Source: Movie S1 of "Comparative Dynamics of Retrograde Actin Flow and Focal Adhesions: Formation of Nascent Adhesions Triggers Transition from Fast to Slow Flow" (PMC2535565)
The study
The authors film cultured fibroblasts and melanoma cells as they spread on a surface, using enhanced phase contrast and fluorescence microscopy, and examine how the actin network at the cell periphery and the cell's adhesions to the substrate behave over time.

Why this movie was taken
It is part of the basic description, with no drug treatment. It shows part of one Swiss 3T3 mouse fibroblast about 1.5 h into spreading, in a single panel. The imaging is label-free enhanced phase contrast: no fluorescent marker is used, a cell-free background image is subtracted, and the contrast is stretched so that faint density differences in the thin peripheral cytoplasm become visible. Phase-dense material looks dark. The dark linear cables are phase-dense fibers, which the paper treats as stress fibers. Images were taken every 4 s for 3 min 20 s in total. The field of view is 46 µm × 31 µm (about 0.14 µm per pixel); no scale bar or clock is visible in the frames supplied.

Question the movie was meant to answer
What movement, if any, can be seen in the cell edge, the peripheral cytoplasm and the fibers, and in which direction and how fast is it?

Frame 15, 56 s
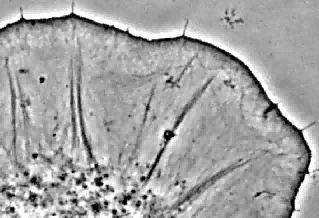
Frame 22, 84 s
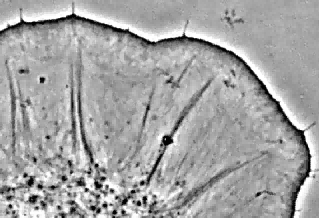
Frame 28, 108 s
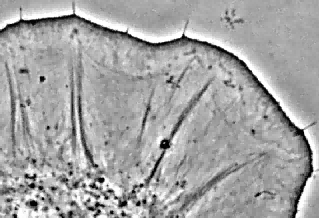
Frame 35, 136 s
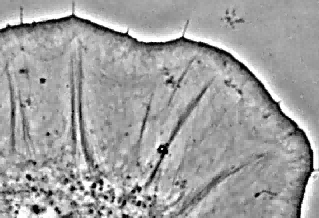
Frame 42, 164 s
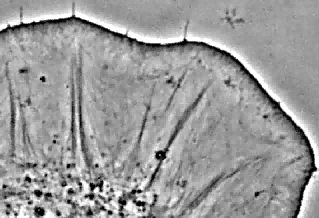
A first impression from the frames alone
A dense fiber segment builds inward from a spot that never moves, so the spot may be an adhesion rather than debris. Seen: at the start this fiber is faint over most of its length. The dense spot keeps its place throughout, and from about 44-72 s the part just inward of it darkens. The dark segment is roughly 3 µm long at 72 s and about 6 µm by 140 s, while the part outward of the spot stays thin. The growth is near lamellar flow speed. The notes treated the spot as probable substrate debris. Inference: a fixed point from which a fiber thickens inward is also what a focal adhesion assembling a fiber, or a snag that bundles passing actin, would look like. Focus changes affect fiber contrast.

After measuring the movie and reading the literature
Denser stretch of fiber flows past fixed spot
In 1 fiber of 1 spreading mouse fibroblast, a dark stretch that seems to grow inward from a motionless speck is mostly fiber that started outside the speck and flowed past it, becoming about 1.4-1.8 times darker on the way; what the speck is, and whether it causes the darkening, is untested.

Two tests that would settle what the speck is, an adhesion label and looking at the glass after removing the cell, cannot be run on this movie. A third, whether the dark stretch keeps a fixed outer limit at the speck, was run and came out against the first reader.

A spreading fibroblast draws its radial cables inward with the flow of the surrounding actin. In one cable of one cell a dark stretch appears just inside a motionless speck at about 44 s and reaches some 6 µm inward by the end. The speck is truly fixed, the inner front advances at 1.7-2.15 µm/min, and texture on the cable flows at 2.2 µm/min outside the speck and 2.1 inside.

But the cable outside the speck was the darker side at the start and fades as the inside darkens. The outer limit of the dark stretch also travels, from 2-3 µm outside the speck to the speck itself or about 1 µm beyond it. So most of what looks like growth is an existing denser stretch carried past the speck. The flow of such features along radial fibers is reported in the source paper.

Transport is not the whole story. Followed with the flow, material becomes about 1.4-1.8 times deeper in contrast between 1-2 µm outside and 2 µm inside the speck, in 7 of 7 overlapping time windows, and the cable narrows farther in. That might be condensation, merging of thin fibers or bundling. The gain is only loosely tied to the speck: gain with loss is seen over 3 µm of this cable, and in 3 of 7 cables measured. A second cable lengthens inward past a debris-like cluster, with its dense part starting outside that cluster.

The speck's identity stays open. It is present from the first frame and as dark as debris outside the cell. In the paxillin movie 1 of 54 stationary dark dots in the inner lamella lay on paxillin signal, as expected by chance; over the whole lamella 20 of 93 did, slightly more than the area share. Another cell line and overlay colours make this weak either way. Five cables in the other label-free Swiss 3T3 movie gave no repeat.

Figure 1A shows this cable and speck without comment; Figure 5 draws fibers growing inward from adhesions. I conclude that a real darkening was misread: mainly flow, some condensation, and no evidence that the speck is an adhesion.

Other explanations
1. Snag or particle that bundles passing actin (about 10-15%). For: density gain and narrowing downstream. Against: no slowing across it (2.2 vs 2.1 um/min); the largest inward/outward step in F1 lies at 6.8 um along the path against 6.1 for the spot and is broad (5.2-8.1 um), so it is only loosely tied to the spot; F2 has its largest step 1.6 um outside its cluster.
2. Internal adhesion assembling the fiber (about 10%). For: fixed; radial fibers are known to grow from adhesions. Against: outer limit not pinned; no slowing; round dot, unlike the streak-like paxillin adhesions in S5; 1 of 54 stationary dark dots in the S5 inner lamella on paxillin signal, 1.9% against 2.0% of area (other cell line, overlay colours, weak). In the whole S5 lamella it is 20 of 93 (21.5% vs 14.9%), a slight excess that goes the other way.
3. Debris under the cell with no effect: the most likely identity of the spot (about 65%), since it is there from frame 1 and as dark as debris outside the cell (minimum grey 47 vs 46). Not proven.
4. Focus, drift or scaling as main cause (<5%): the two sides change oppositely and granules stay dark.

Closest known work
PMC2535565 (source, opened): nearest. Same: inward flow of dense features along radial fibers, 2.4 um/min in the lamellum of this cell. Left as new: only that one stretch becomes denser as it passes a fixed mid-fiber spot.
PMC4714978 (opened at keywords): dorsal stress fibers elongate from adhesions at about 0.25 um/min in U2OS (citing Hotulainen and Lappalainen 2006), and arcs merge into thicker bundles during flow. Differs: labelled, slower, growth from tip adhesions.
PMC8610420 (opened at keywords): stationary internal adhesions along stress fibers in Drosophila follicle cells. Differs: adhesions labelled, segments added at the front.
PMC3312244 (opened at keywords): review of fiber growth from adhesions.
Six literature searches gave nothing on bundling at debris; coverage is limited to titles and abstracts.

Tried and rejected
- My first report said the outer limit of the dense part stays at the spot, so transport alone was excluded. Direct measurement shows it moves; that claim is withdrawn.
- I also likened the neighbours' faint outer ends to this fiber. Their density rises gradually, not in a step, so that argument is dropped.
- Drift, focus and scaling as main cause: rejected.
- Integrated-density front was unstable at several thresholds; the depth front was used.
- Automatic ranking of fixed spots was contaminated by fiber detections and is not used.
- Five S4 fibers: no repeat.

